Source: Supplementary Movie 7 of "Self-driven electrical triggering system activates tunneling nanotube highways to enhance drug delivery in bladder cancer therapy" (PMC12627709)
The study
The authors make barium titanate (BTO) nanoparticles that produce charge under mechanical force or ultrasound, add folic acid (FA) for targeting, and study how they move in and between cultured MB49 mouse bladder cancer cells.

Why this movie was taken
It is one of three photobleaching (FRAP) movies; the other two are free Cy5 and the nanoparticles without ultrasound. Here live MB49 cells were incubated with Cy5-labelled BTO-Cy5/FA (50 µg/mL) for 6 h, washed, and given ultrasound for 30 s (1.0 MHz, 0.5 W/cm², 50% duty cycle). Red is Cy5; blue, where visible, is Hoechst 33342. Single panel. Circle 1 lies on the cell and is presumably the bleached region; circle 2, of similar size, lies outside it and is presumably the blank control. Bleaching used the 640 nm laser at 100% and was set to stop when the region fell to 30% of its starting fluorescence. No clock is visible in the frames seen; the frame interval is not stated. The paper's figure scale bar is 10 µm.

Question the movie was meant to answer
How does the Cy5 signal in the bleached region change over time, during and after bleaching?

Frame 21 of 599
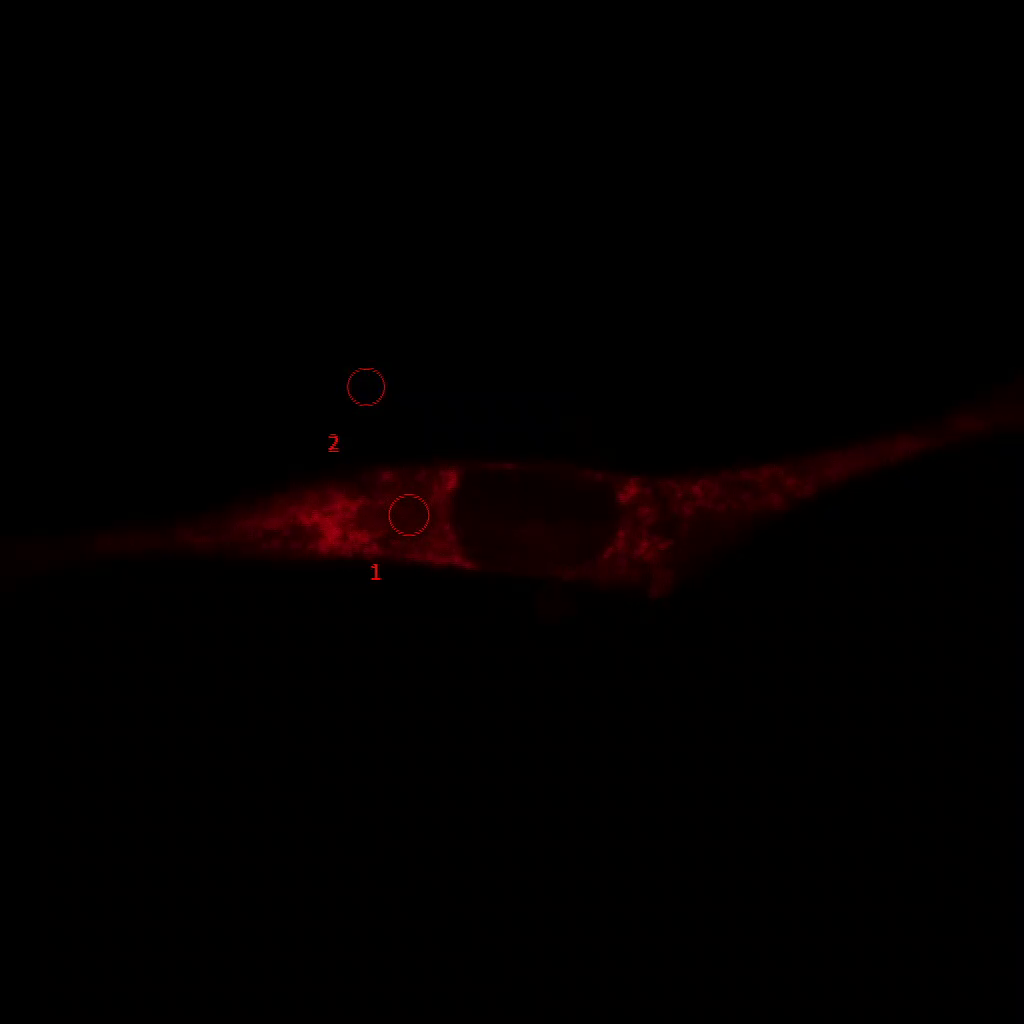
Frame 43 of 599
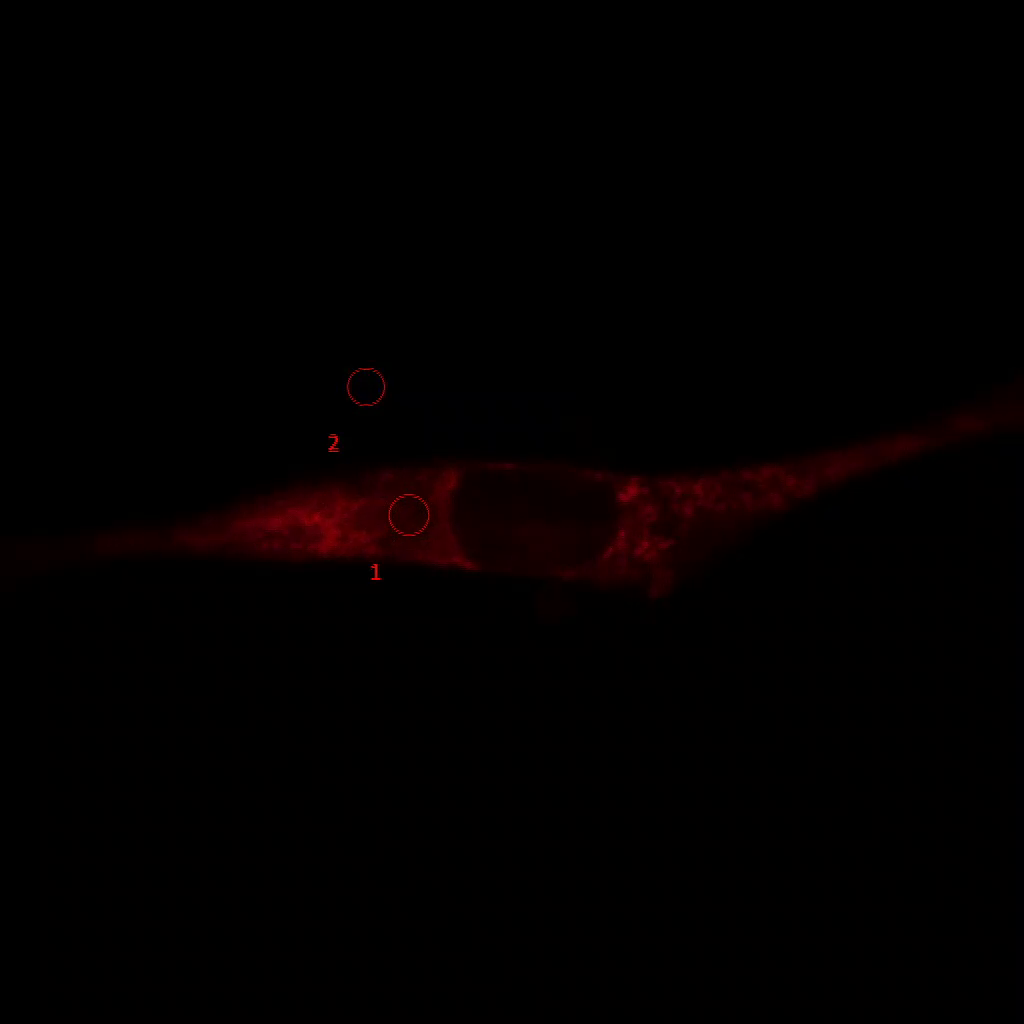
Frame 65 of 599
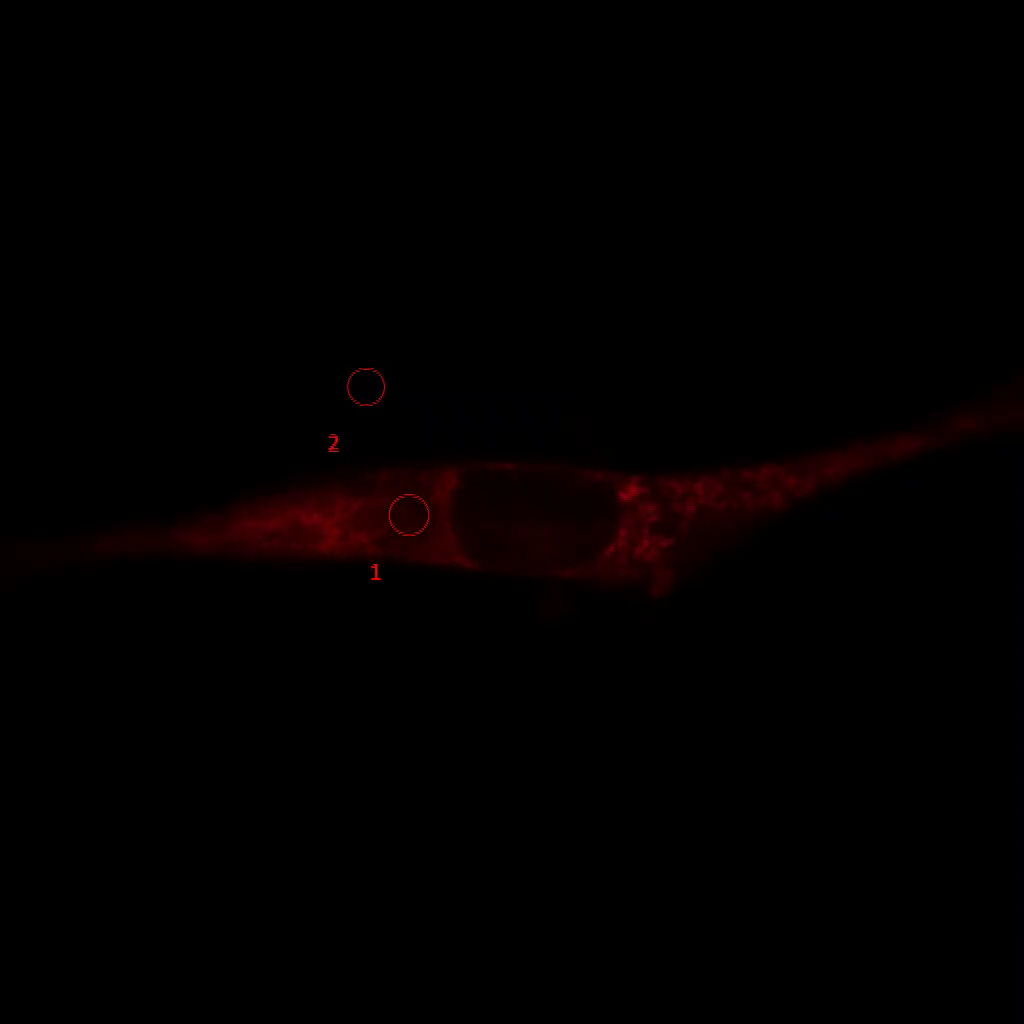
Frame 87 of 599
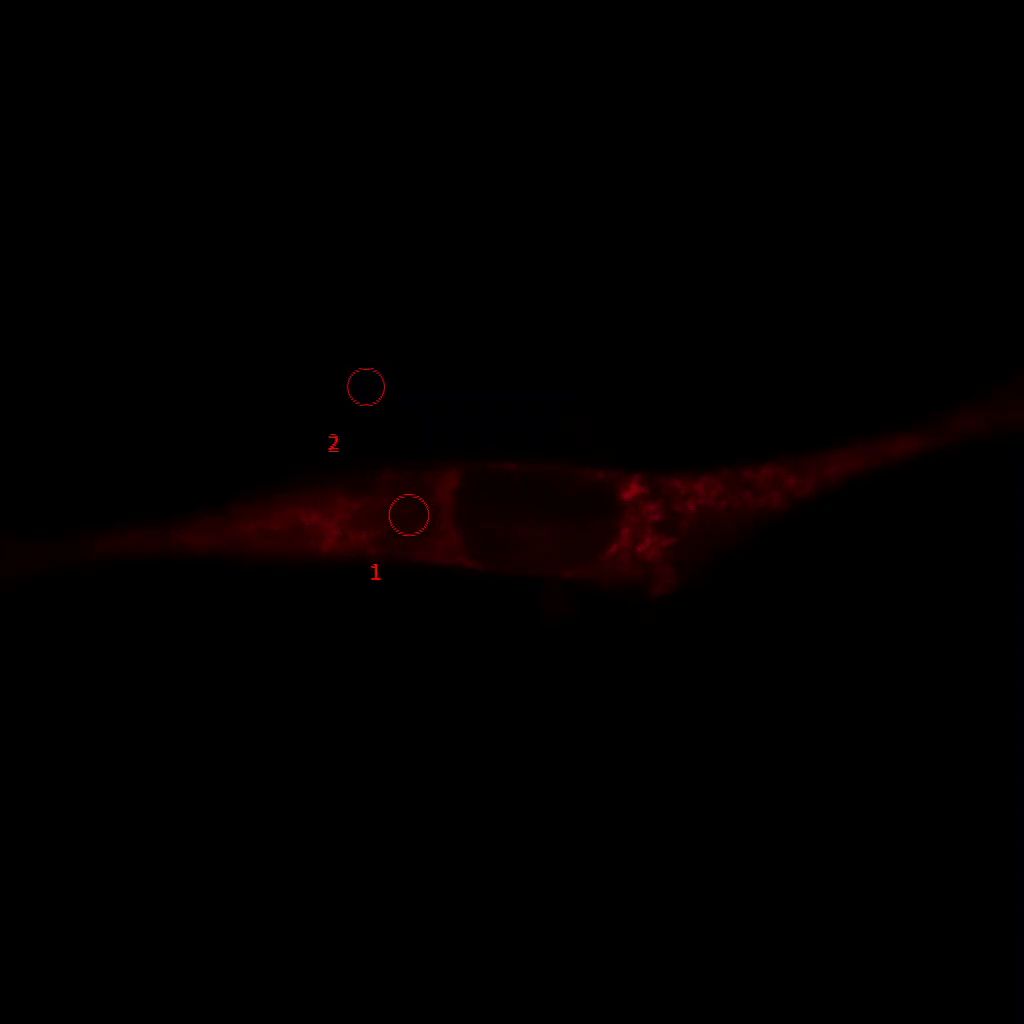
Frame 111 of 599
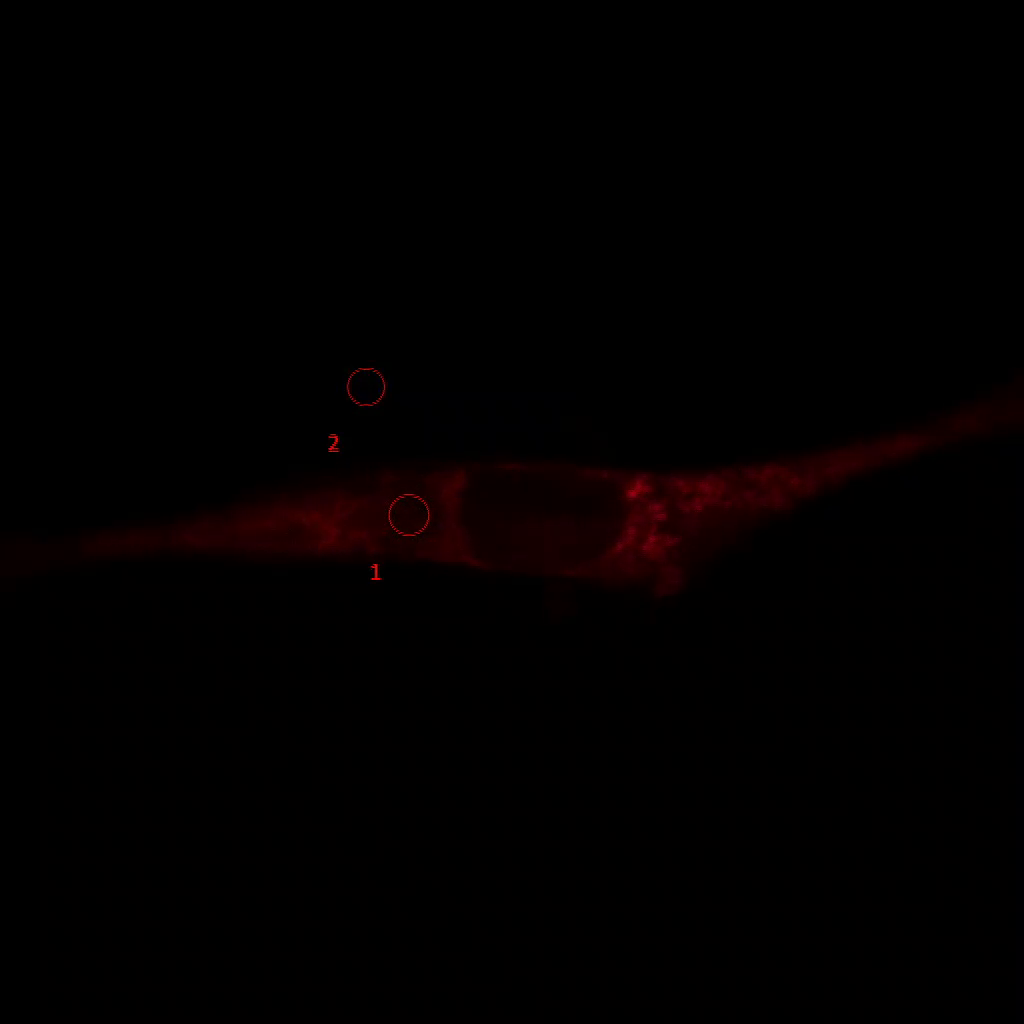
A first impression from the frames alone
The patch resists bleaching: a long pause near half brightness under an apparently continuous laser, then a sharp rebound. Seen: the patch falls to about 55% by frame 15, holds there to about frame 43, and sinks to about 28% only as the surrounding cytoplasm drains. Near frame 157 it turns upward, gaining a third within about eight frames. Known: in continuous bleaching of a mobile dye, a plateau can mark a balance between destruction and supply, and the supply then drains the neighbourhood. Inference: the laser stayed on until about frame 156, and the plateau, drain and rebound reflect one fast-exchanging pool. The time needed to reach the stop level would then itself report mobility. It is about 150 frames here against about 20 in the companion movies, so the usual recovery percentage may miss the main difference of this cell. Weaker bleaching, different imaging speed or misalignment could also explain the long bleach.

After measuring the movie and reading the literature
Steady dye supply probably prolonged the laser bleaching
In one cell the bleached patch stalled near half brightness, probably because dye from the rest of that cell kept replacing what the laser destroyed, but the surroundings first brightened, so one simply diffusing pool of dye does not explain it.

The decisive tests are missing: no laser log, raw intensities, fixed cells or second ultrasound cell. The conclusion therefore rests on one cell.

The observation holds in that cell. The patch drops to 55% by frame 15, stays at 53-54% to about frame 41, sinks to 26% by frame 155, then gains a third in six frames. Neither of two companion cells shows this; they reach the 30% stop in about 8 and 21 bleach frames, against 152.

The laser was probably on until about frame 156. The patch sits at 60-68% of its ring until frame 157 and reaches 83% by frame 161. The flat ratio alone is weak evidence, because free Cy5 also stays flat after its fall; the abrupt change is what counts. The cell loses 22% of its signal, about five patch contents, so supply from its own cytoplasm is enough. Weaker bleaching contributes: first-frame loss is 0.15 against 0.22 and 0.24, worth less than a twofold difference. Frame pace looks similar in the three movies (inference).

The last step, one fast-exchanging pool, failed its test. A diffusion model follows the patch but never brightens the surroundings and recovers to 61% rather than 98%. The real surroundings first brighten: 101 of 141 blocks, in order of distance on the bleached side (54 of 56 blocks, rho 0.63) but not beyond the nucleus (rho 0.10). The no-ultrasound nanoparticle cell shows order too (rho 0.38); free Cy5 does not (rho -0.09). Cause is untested. Dye release from organelles would fit, as for TMRM (PMC3587568), but two measurements speak against my first reading: granularity did not fall while brightness rose, and nuclear-area signal rose in all three cells.

The source paper plots this trace in Fig. 5n-c and reports 290.6 s as resistance to bleaching through better transport. The suggestion that bleach time reports mobility is thus in print, and balance of bleaching with supply is established in continuous photobleaching (PMC3557157). The paper omits the draining and brightening of the same cell's cytoplasm, and labels a 144 s image as recovery although bleaching ran to 290.6 s. Supply through nanotubes is not tested by this movie, and ultrasound cannot be credited from one cell per condition. A fixed bleach dose in many cells, with fixed-cell and organelle-marker controls, would decide.

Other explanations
1. Laser stopped near f15, later fall from monitor bleaching or focus: about 0.04. Against: abrupt relaxation at f156, distant shells do not fall early, shift <=0.2 px (in-plane only, axial focus untested).
2. Weaker bleaching alone: about 0.08. Initial loss is 30-36% lower, which gives about 1.5-1.7 fold, not 7-19 fold. It contributes; delivered power is not recorded.
3. Different frame interval: about 0.03. Paper seconds over bleach frames give 1.6-2.0 s in 3 of 3 movies (inference).
4. Dark state or bleach-resistant Cy5 without transport: about 0.07. Does not explain draining of surrounding cytoplasm; could add to the fast step at f156-161.
5. Codec freezing: about 0.05. It flattens steps but the drop-shoulder-decline-rebound is in the published plot.
6. Brightening as pure outward redistribution: the cell sum rises to 1.047 at f31 during destruction, against it, though the sum moves about 1.6% at a key frame and out-of-plane dye is unmeasured.
7. Ultrasound as cause: cannot tell, 1 cell per condition with different shape, brightness and patch position.

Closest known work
Nearest: PMC3557157 (passages opened): quantitative FLIP; describes continuous photobleaching as decay set by bleaching and transport, and depletion zones round the spot. Same principle; differs in probe (eGFP), no brightening in the passages read.
PMC12627709 (source, opened): same curve and bleach time, read as TNT transport.
PMC3637372 (passages opened): nanoparticle FRAP at mitochondria, recovery in seconds; no prolonged bleach.
PMC3587568 (passages opened): TMRM released from mitochondria unquenches, cell fluorescence rises, waves can travel; different dye and trigger.
PMC10627182 (passages opened): far-red mitochondrial dye used with a local laser flash to depolarise mitochondria; different dye.
PMC13486756 and PMC5780497: search abstracts only.
Left as new: only the distance-ordered brightening before the drain, in 2 of 2 nanoparticle cells, cause unknown.

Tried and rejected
Withdrawn: the claim that texture loss in this cell supports organelle release; std/mean fell (0.242 to 0.194) only because the mean rose. Withdrawn: nuclear rise as support for nanoparticle-borne dye; it occurs in 3 of 3 cells (main 14.2 to 18.0, free Cy5 3.0 to 7.9 and 2.2 to 4.9, no-ultrasound 11.2 to 32.1 and 5.1 to 13.9), partly hand-placed boxes. Block threshold alone is not specific: 43 of 62 free-Cy5 blocks also pass 1.08, without order. The no-ultrasound cell mean fell while shells brightened (30.0 to 28.1), so net signal gain is 1 of 2. First optimiser run discarded for poor fit. Mass balance is order-of-magnitude: 8-14 patch contents predicted destroyed against 5.5-6.7 lost. Recovery to 98% is not clean: final patch/ring is 1.25 and cell sum 0.73. Drift, saturation, repeated frames: not found.

